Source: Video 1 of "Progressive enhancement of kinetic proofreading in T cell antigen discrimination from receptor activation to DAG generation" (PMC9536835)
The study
The authors use a light-controlled ligand-receptor pair to ask where in the T cell signalling cascade cells measure how long a ligand stays bound. Human Jkt (Jurkat) T cells express a synthetic receptor, zdk-CAR. They sit on a glass-supported lipid bilayer carrying its ligand, the purified light-sensitive protein LOV2, whose interaction with the receptor is controlled by blue light. The bilayer also carries human ICAM-1, which holds the cells down independently of light.

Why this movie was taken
It is part of validating the ICAM-1 adhesion method. Single grey panel, fluorescently labelled LOV2 (brighter means more LOV2), apparently by TIRF, which images only close to the glass; the dye used here is not certain. Cells had adhered for 5 min before the start. Stated protocol: 2 min strong blue light, then 3 min dark, for two cycles; light status is printed top left ("LED ON" in the first and last frames). The MM:SS clock runs 00:00 to 07:00; frame interval not stated. Scale bar 20 µm.

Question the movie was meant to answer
How does the LOV2 signal under the cells behave as the blue light is switched on and off, and does it behave the same way each time?

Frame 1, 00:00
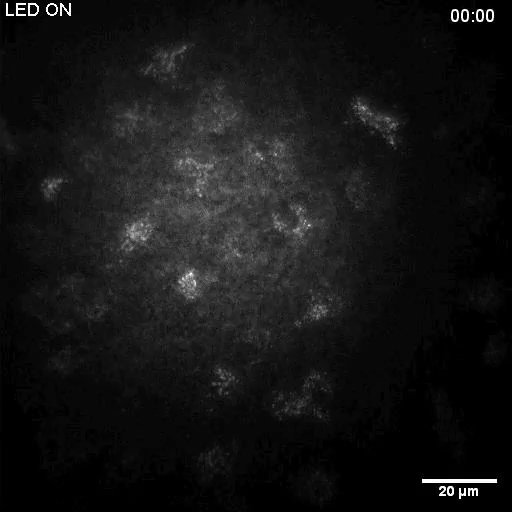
The Jurkat cells are holding LOV2 in their contacts with the bilayer, with receptor-ligand binding apparent even though the LED has just been marked on. LOV2 diffuses in the supported membrane, and wherever zdk-CAR binds it, ligand is trapped and concentrated beneath the cell. From other work, Zdk binds dark-state LOV2, and a photon of blue light changes LOV2's conformation so that Zdk quickly unbinds (PMC6488292); LOV2 recovers in darkness with a time constant of 37 to 81 s (PMC10751770). Light should therefore release the ligand and darkness restore binding. ICAM-1, presumably through the integrin LFA-1, should keep the cells attached throughout, so that loss of LOV2 would mean unbinding rather than a cell leaving.

Here about twenty patches, most about 7 to 13 µm across, stand above a dim haze that is probably mostly unbound LOV2; its brighter centre reflects uneven illumination, which also makes central contacts look weaker than they are. Within patches LOV2 is granular, suggesting ligand-bound receptors gathered into microclusters. Contacts range from compact to elongated, so engagement differs between cells. One looks like a horseshoe, but its open side falls on a dim spot in the illumination, so that gap need not lack ligand. The enrichment probably formed in darkness during the 5 min of adhesion, but one frame cannot show this. Cells without bound ligand would be nearly invisible.

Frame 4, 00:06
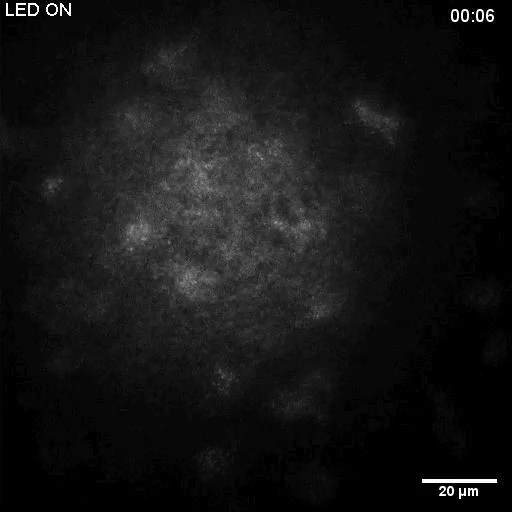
The zdk-CAR receptors are letting go of LOV2: within 6 s of blue light the ligand trapped beneath the cells is dispersing. Its grains go first, losing nearly half their contrast by 3 s and about 70% by 6 s, while roughly 60% of the excess ligand is still beneath the cells. Clusters therefore come apart faster than ligand leaves the contact. The brightest compact contact has become a dimmer, broader cloud, as expected if freed LOV2 spreads through the fluid bilayer. From other work, strong blue light can shorten the LOV2-Zdk binding half-life to about 0.5 s (PMC6488292), so escape by diffusion, probably slowed by brief rebinding, is the likelier brake than unbinding itself.

The haze between cells brightens by about 1% while the patches fade, which argues against bleaching as the main cause and fits bound ligand rejoining the mobile pool. The remaining signal lies over the same footprints, consistent with cells staying put, though LOV2 alone cannot prove adhesion. This loss supports the earlier inference that the initial patches were receptor-bound ligand.

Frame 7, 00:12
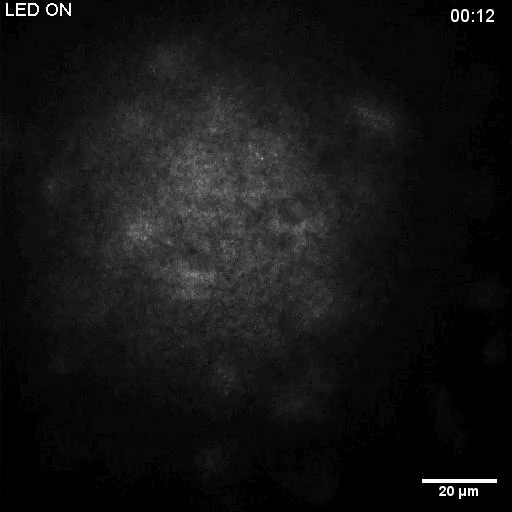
The receptors have now lost most of their bound LOV2: by 12 s about a third of the starting excess remains and the grains are almost gone. The excess falls by roughly a fifth to a quarter every 3 s, as it has since the light began, so this is one continuing decay with a time constant near 12 s rather than a separate slow phase. The elongated and outlying contacts hold diffuse ligand like the larger central ones. From other work, bilayer lipids diffuse at 2 to 3 µm²/s (PMC4704007) and anchored proteins probably somewhat more slowly, so free ligand should leave a footprint 7 to 10 µm across within several seconds. The slower loss seen here suggests rebinding or hindered diffusion beneath the cells.

The haze goes on brightening slightly, as expected while ligand returns to the mobile pool. Two dark spots where the horseshoe contact lay do not report ligand: they belong to a fixed pattern in the illumination.

A few sharp puncta stay in place within one contact, so they are probably LOV2 held in a form that light does not readily release.

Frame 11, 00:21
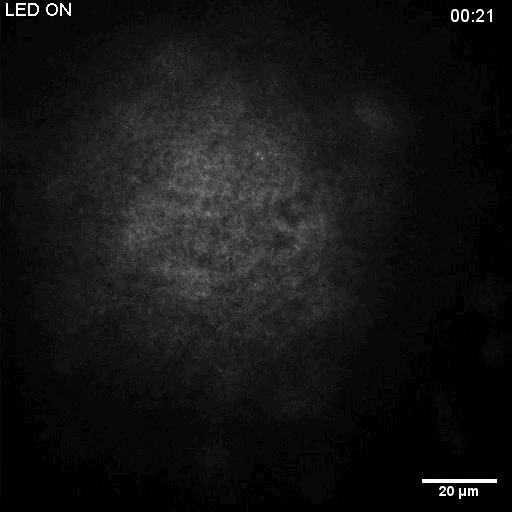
The receptors are nearing their lit state: just under a fifth of the starting excess of LOV2 remains at 21 s, and ligand is becoming even across the bilayer. In absolute terms little is left to lose, but the fractional decay has slowed only slightly since the first seconds. No grains remain in most contacts, so what persists is diffuse ligand, probably delayed by rebinding or by the narrow gap beneath a cell. Some outlying contacts lag: one near the dim margin still holds about a third of its excess, while most central ones hold less than a fifth. A larger footprint, weaker local blue light or more receptors could each slow clearance.

The haze has brightened by about 4% since the start, further evidence that LOV2 is being returned to the bilayer rather than bleached. The dark spots at the horseshoe contact keep their place and depth, as a fixed illumination pattern should, and give no evidence of ligand being excluded by a cell.

Two sharp puncta remain in place, still best explained as LOV2 that light does not release.

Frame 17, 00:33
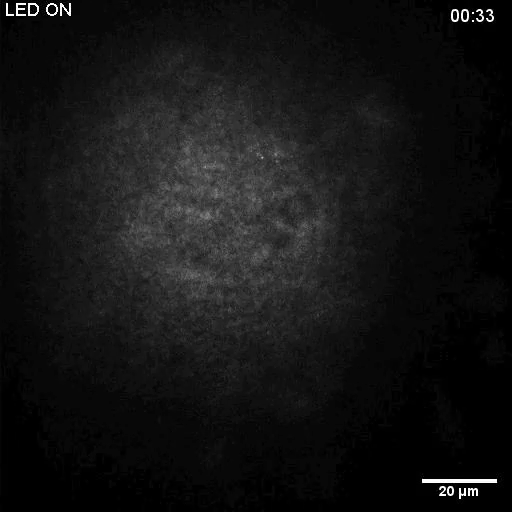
The receptors are completing release: the excess LOV2 beneath the cells falls from just under a fifth of its starting value at 21 s to just under a tenth at 33 s. Several outlying contacts still show a faint, diffuse trace, while the central ones are hard to tell from the haze. Because the decay goes on under constant light, most of this trace is probably ligand still escaping rather than a stable bound fraction. No patch rebuilds, so blue light is probably re-exciting LOV2 faster than it can relax to the binding form.

A weak band that looks like residual enrichment where the compact contact lay is not bound ligand: it is one arc of the same fixed illumination pattern that produces the dark spots near the horseshoe contact. The haze itself holds level, so the mobile pool is intact.

The brighter puncta stay fixed while fainter neighbours flicker, consistent with a little LOV2 that light cannot release.

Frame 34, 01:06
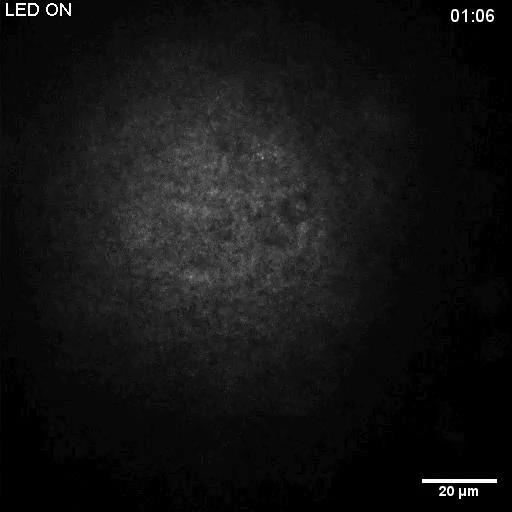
The receptors have reached their lit state and stay there. The last excess LOV2 leaves by about 00:45, and by 01:06 the contacts average within about 1% of the surrounding haze, relative to where they began. That near-complete loss leaves little room for stable binding by lit LOV2 at this light level. No patch is rebuilt under continuous blue light, consistent with light holding most LOV2 in its weak-binding form.

The contacts are now invisible in the LOV2 signal, so whether the cells remain cannot be read from it. The dark spots and pale arcs in the central haze are stationary and belong to the illumination; neither residual binding nor exclusion beneath a tight contact is needed to explain them.

The small cluster of puncta is the one real exception. It stays put as its members flicker, as expected for LOV2 that is aggregated, clustered by a cell or internalised near the glass.

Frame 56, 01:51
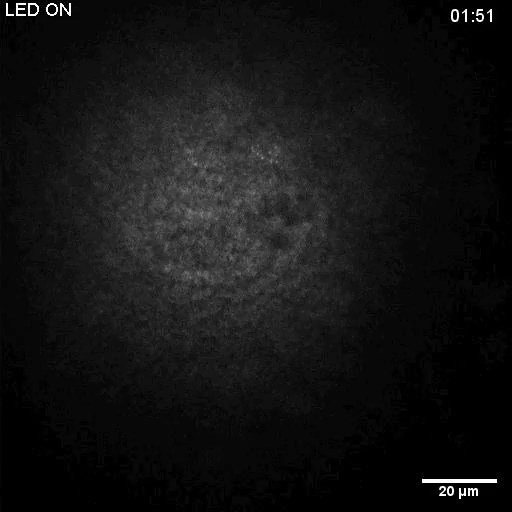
The receptors remain in their lit state, with no LOV2 contact rebuilt by 01:51, close to the end of the stated 2 min of blue light. The lack of recovery suggests that light keeps most LOV2 in its weak-binding form. The haze declines only by a percent or two, so ample ligand should remain for rebinding in the dark. The fixed arcs and dark spots in the central haze are unchanged.

The puncta do change. They occupy an area about 7 to 8 µm across, and their total signal above the haze grows by roughly 40% after 01:06, with more of them distinguishable, while the texture of the nearby haze does not. LOV2 is therefore collecting, or coming closer to the glass, at one site while receptors elsewhere hold almost none. That cell-sized spread makes simple bilayer aggregates less likely; a cell could be clustering LOV2 or carrying internalised LOV2 near its lower membrane, though this movie cannot distinguish these.

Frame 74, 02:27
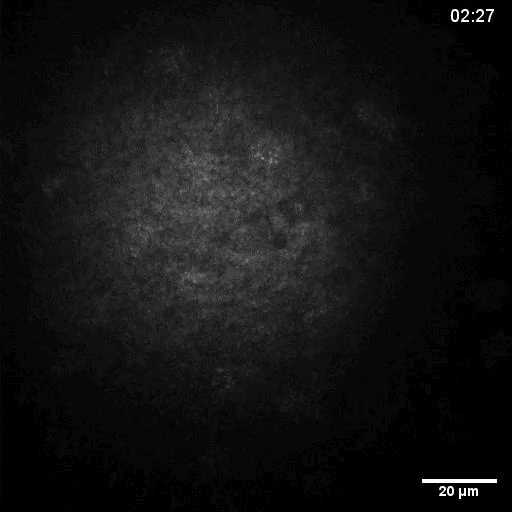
The receptors are beginning to recapture LOV2 now that the light is off. The LED mark is still present at 02:00 and gone by 02:03, yet enrichment is barely measurable at 02:09. Faint, granular ligand emerges at several outlying sites around 02:15 and by 02:27 reaches a little over a tenth of its starting level. Rebinding is thus much slower to appear than release. The delay fits thermal recovery of LOV2, known to take tens of seconds (time constant 37 to 81 s; PMC10751770), with diffusion then feeding ligand to the receptors. Patches appearing together at the sites they occupied before suggest cells already attached, as ICAM-1 adhesion would predict, rather than new arrivals.

Diffuse LOV2 also builds slightly around the puncta, making a cell footprint there more likely and weakening the earlier idea of cell-free bilayer aggregates. At the horseshoe contact ligand begins to return as well, although the fixed dark spots there hide its shape.

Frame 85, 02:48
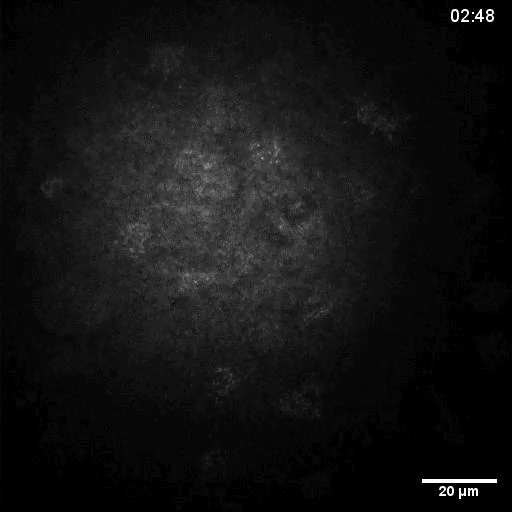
The receptors keep recapturing LOV2, and by 02:48, some 45 s into darkness, most contacts are recognisable again, holding about a quarter of their starting excess. The rise is steady, with no plateau, whereas light had removed some two-thirds of the excess within 12 s. Such slow recovery suggests that dark reversion of LOV2 is an important brake, since diffusion into a 10 µm footprint should take less time; receptor supply could also contribute.

Ligand returns as grains rather than an even film, probably because bound receptors gather into microclusters. One contact about 8 µm across emerges from the haze only around 02:39 to 02:48, a small outlying contact becomes a partial ring, and the elongated contact re-forms along its former axis. These recovered positions fit cells that stayed attached in the light, presumably through ICAM-1; in the same study's Zap70 movie, reporter-bearing cells stay at their sites through both light periods.

At the horseshoe contact the return is weak. The puncta persist and brighten within their growing patch.

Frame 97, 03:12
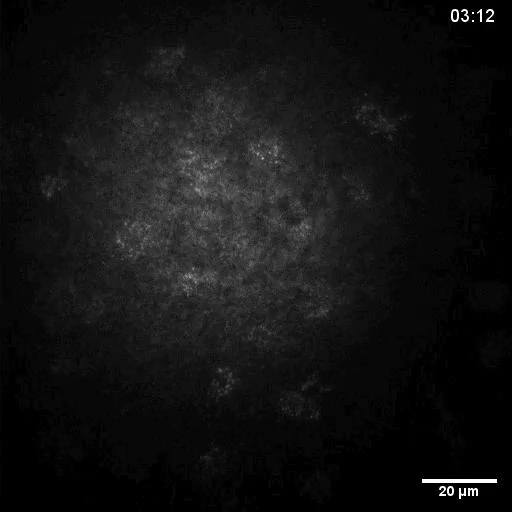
The zdk-CAR receptors go on gathering LOV2, about 70 s into darkness, at much the same rate as before: the excess beneath the cells rises from about a quarter to about 40% of its starting value by 03:12. With a LOV2 recovery time of 37 to 81 s from other work (PMC10751770), more than half of the ligand should already be competent to bind, so receptor availability or slow clustering may now help set the pace.

Cells differ in how fast they recover. Several outlying contacts strengthen, one of them already past half its starting excess, and another faint site is clearer on the far side of the field from the main group. The puncta-rich contact gains a little diffuse ligand while its puncta brighten. Since all cells share the same dark period, these differences probably reflect receptor number or contact area more than LOV2 reversion alone.

One contact widens to about 10 µm, and the small outlying contact remains a granular ring around a weaker centre. Binding may be revealing membrane already attached, or renewed receptor engagement may be driving actin-based spreading; LOV2 alone cannot separate these.

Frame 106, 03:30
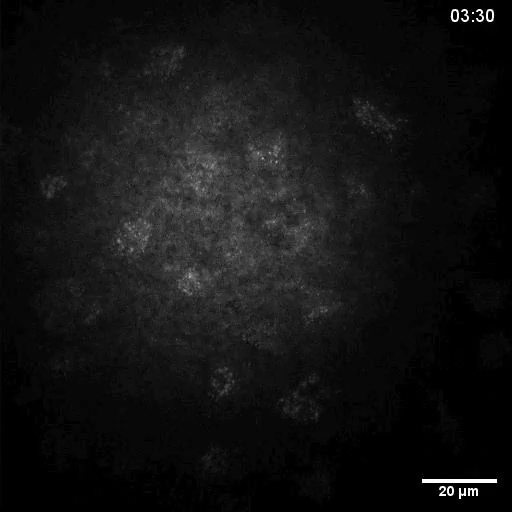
The zdk-CAR receptors are still accumulating LOV2 about 90 s into darkness, reaching roughly half of their starting excess by 03:30, now mostly by concentrating it within existing contacts. The contact that had widened to about 10 µm keeps roughly that size while its grains become denser and its edge sharper. This fits more bound receptors joining microclusters inside a footprint that has largely stopped spreading. The elongated peripheral contact also fills into a more continuous band. The puncta-rich contact barely gains diffuse ligand, so cells still differ in how quickly they recover.

Ligand is not spread evenly beneath each cell. One outlying contact now has a weaker centre within a granular rim, and its small neighbour keeps the ring form it has had since it reappeared. A very large, faint contact nearby in the periphery shows a rim too. Rims could reflect actin-driven clustering, a membrane held closer to the bilayer at the edge, or ligand being captured first by receptors at the edge as it diffuses in.

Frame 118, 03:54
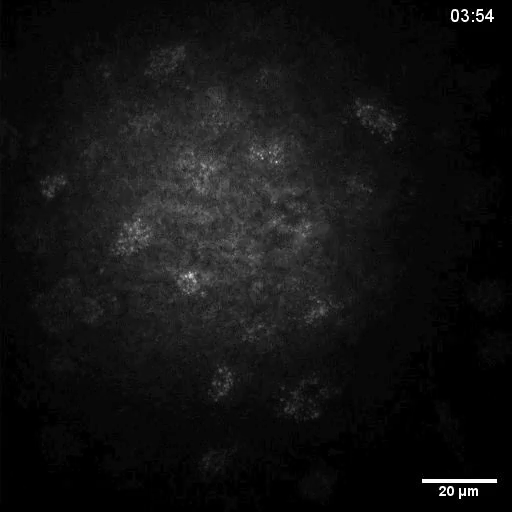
The zdk-CAR receptors keep gaining LOV2 nearly 2 min after the light went off, with no plateau yet: the mean excess beneath the cells climbs from about half to 60 to 70% of its starting value between 03:30 and 03:54. The elongated contact and the small outlying ring are among the clear gainers. From other work, LOV2's recovery time is 37 to 81 s (PMC10751770), so most ligand should be competent by now; a rise that stays this steady suggests that capture by receptors, supply through the bilayer or growing contact is also limiting.

Bound ligand rearranges as it accumulates. In a compact contact about 7 µm across, ligand concentrates toward one side from about 03:39, forming a brighter core by 03:54 while the footprint stays similar. Bound receptors may be coalescing there, as when actin flow carries T cell microclusters together, though that flow is not visible here.

The small ring-like contact fills its centre, so that ring was transient rather than a fixed loose centre. Its larger neighbour keeps a slightly weaker centre.

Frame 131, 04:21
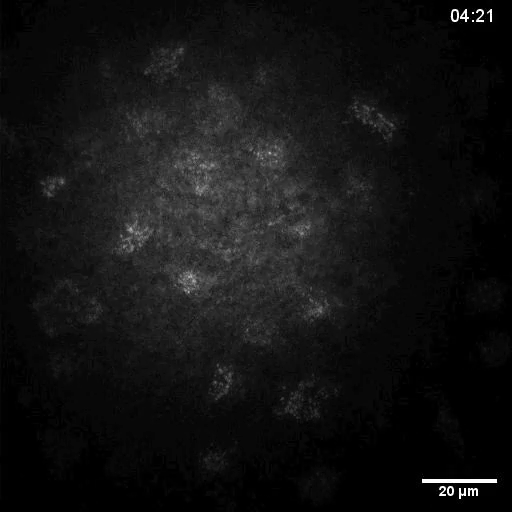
The zdk-CAR receptors continue to take up LOV2 about 2 min 20 s after the light went off: the mean excess rises to about 75 to 85% of its starting value by 04:21, and the gain is only now starting to slow. Recovery over more than two minutes outlasts what LOV2 reversion alone would predict from its known lifetime, so receptor supply, ligand supply and cell behaviour probably shape this late phase.

In the compact contact, the off-centre core persists to about 04:15 and by 04:21 has given way to a more even cluster, as expected if microclusters are mobile and still being rearranged, probably by actin. The elongated contact gathers into a tighter band of grains.

A very large, faint peripheral contact, about 18 to 20 µm across, shows a clearer rim around a weak centre, suggesting a well-spread cell that binds ligand mainly at its edge. At the horseshoe contact, ligand enrichment rises noticeably, so that cell too is binding, only later than most.

Some sharp puncta in the puncta-rich contact have dimmed or shifted since about 03:30, so not all of them are truly fixed.

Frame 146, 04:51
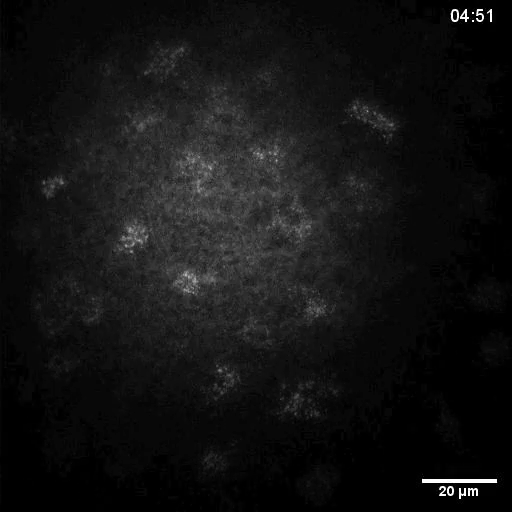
The zdk-CAR receptors finally approach a dark-state plateau almost 3 min after the light went off: the mean excess beneath the cells hardly changes after about 04:30, at roughly 80 to 90% of its starting value. Release and rebinding by individual pairs presumably continue, since even dark-state bonds last only about 10 s in other work (PMC6488292), so the plateau is probably a balance rather than a frozen state.

Recovery is uneven between cells. The elongated and compact contacts, among the brightest at the start, are still a little short of their first level, whereas several weaker contacts, including the large rimmed one, now exceed theirs. The horseshoe contact has regained granular ligand over a patch about 10 µm across; it has filled gradually, with part of its shape hidden by the fixed dark spots in the illumination.

Elsewhere, cells mostly rearrange bound ligand. One contact about 9 µm across gathers its grains into a denser, rounder cluster, while the puncta-rich contact loses some diffuse ligand and its puncta dim. These opposite changes under shared darkness point to cell-driven remodelling, probably through actin.

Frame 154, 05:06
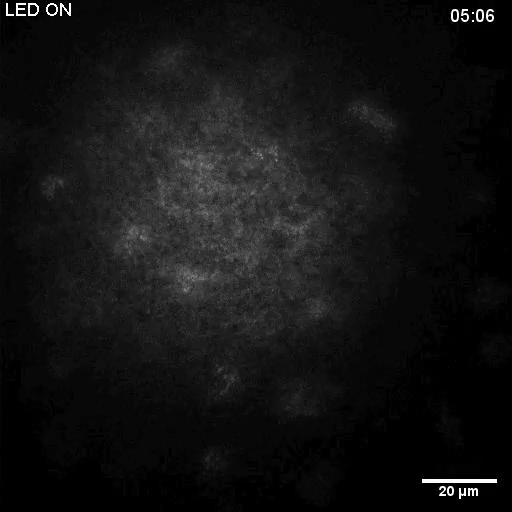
The zdk-CAR receptors are releasing LOV2 a second time, and at almost exactly the speed of the first. The LED mark returns between 04:57 and 05:00, when contacts are still granular; by 05:06, 6 s later, about 62% of the excess remains, the same fraction as 6 s into the first light period. Grains again go faster than bulk ligand, having lost about three-quarters of their contrast. Matching release after 3 min of dark rebinding suggests that LOV2's light response and ligand's escape from the contacts are unchanged by one cycle. The haze brightens slightly as the contacts fade, again favouring ligand rejoining the mobile pool over bleaching.

The compact contact has blurred into a dim cloud, and the elongated one keeps its outline but loses its grains, as expected while freed ligand escapes by diffusion and brief rebinding. The horseshoe contact fades along with the rest. A few sharp puncta survive in the puncta-rich contact, supporting a light-resistant LOV2 fraction there.

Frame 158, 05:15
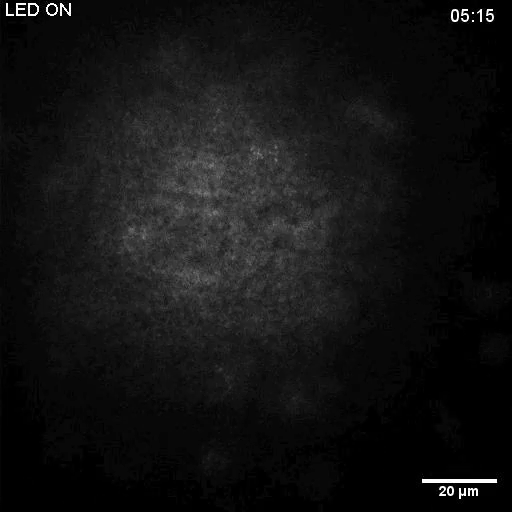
The zdk-CAR receptors have lost most of their remaining LOV2 by 05:15, some 15 s into the second light period: just under a third of the excess is left, close to the value at 15 s in the first. The decay again has a time constant of about 12 to 13 s, without a distinct slow phase. The repeat argues that one cycle leaves release intact.

The small ring-like contact still holds roughly 40% of its excess at 05:12, the compact contact has almost merged with the haze, and the elongated contact shows a diffuse ghost. In this second release, larger contacts tend to clear more slowly, as diffusion out of a footprint would predict. Yet the elongated contact, only about 7 µm wide at most, should lose freely diffusing ligand in a few seconds, so weak rebinding or hindered diffusion under the cell probably contributes too.

The puncta have dimmed somewhat as diffuse ligand left, but the sharpest remain, as expected for a light-resistant fraction.

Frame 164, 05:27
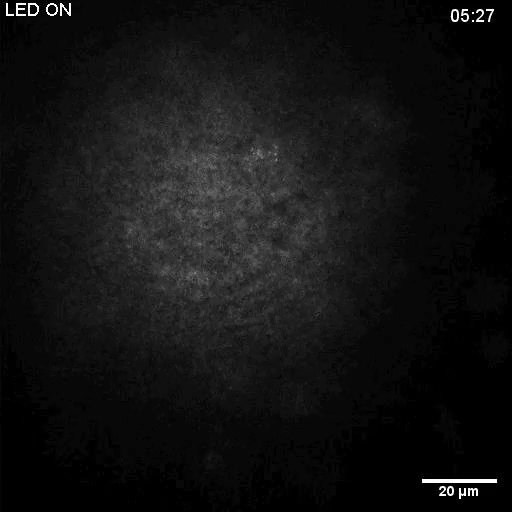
The zdk-CAR receptors are settling into the lit state again: some 27 s into the second light period about an eighth of the excess LOV2 remains, the same as at that point in the first. The elongated contact's ghost fades steadily and is barely visible by 05:27, and several faint outlying contacts also sink toward the haze. Because these traces continue to disappear under constant light, they are probably LOV2 leaving late, delayed by rebinding or hindered diffusion, rather than a stable bound fraction.

The pale band and dark spots in the central haze are the fixed illumination pattern, so no residual binding needs to be invoked there.

The puncta behave differently from every contact: while diffuse ligand fades elsewhere, their signal stops falling and begins to grow between 05:15 and 05:27. As in the first light period, LOV2 is gathering, or moving nearer the glass, at this one site in the light.

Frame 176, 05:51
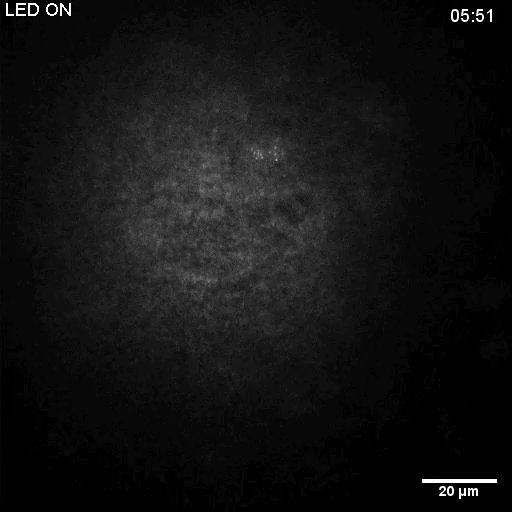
The zdk-CAR receptors have settled into a second lit steady state, nearly a minute into this light period. The last outlying traces still detectable at 05:27 sink into the haze by about 05:50, and the contacts then average within a few percent of their starting excess from zero, much as in the first cycle. No LOV2 contact is rebuilt, which suggests that blue light again holds most LOV2 in its weak-binding form.

The puncta go on brightening through 05:51 while the diffuse signal around them stays level and the texture of the haze elsewhere is unchanged. A site that gains LOV2 as every other contact loses it is unlikely to be ordinary receptor binding. A cell may be clustering LOV2 or carrying it in compartments that come close to the lower membrane, where this imaging sees them; the movie cannot tell these apart.

The central band and dark spots repeat the pattern of the first light period in the same places, as expected for fixed illumination structure rather than a cell reshaping its contact.

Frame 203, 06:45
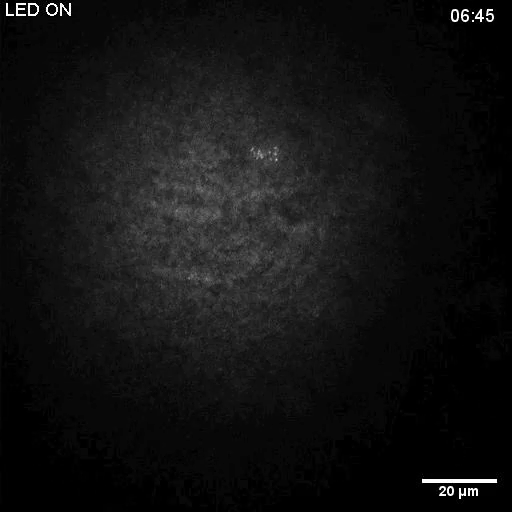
The zdk-CAR receptors stay in their second lit steady state, about 1 min 45 s into this light period, with no LOV2 contact rebuilt between 05:51 and 06:45. The contacts are as close to the haze as at 01:51, a similar point in the first light period, so one cycle of dark rebinding has not noticeably changed how fully light keeps receptor and ligand apart. The streaks, arcs and dark spots in the central haze are fixed features of the illumination and do not indicate rebinding or exclusion.

The one clear change is at the puncta. They keep nearly the same two-group arrangement for almost a minute, so they are not freely diffusing, yet their signal above the haze continues to climb and is about twice its 05:15 value by 06:45. The overall haze declines slightly over the same time, so this is not a general brightening. Their gain under light, seen in both light periods, points to clustered or internalised LOV2 building up or nearing the glass at one cell.

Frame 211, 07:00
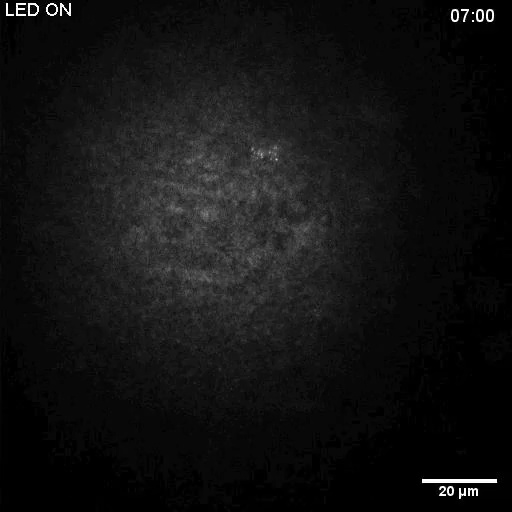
The zdk-CAR receptors finish the second light period still in their lit state: no LOV2 contact is rebuilt from 06:45 to 07:00, about 2 min after the LED mark returned. The light therefore holds ligand and receptor apart for as long as it did in the first period. The puncta remain bright in the same arrangement, the only LOV2 concentrated in the light. The faint curved margins and dark pits in the central haze are the fixed illumination pattern.

Over the whole movie, excess LOV2 left with a time constant of about 12 s in both light periods and reached a similar end state, while in darkness it returned over more than two minutes to roughly 70 to 90% of its first level. Release is therefore seen twice, but rebinding only once, since the movie ends before a second dark period. Contacts returning together at their earlier sites remain the best, though indirect, evidence in this movie for light-independent ICAM-1 adhesion.

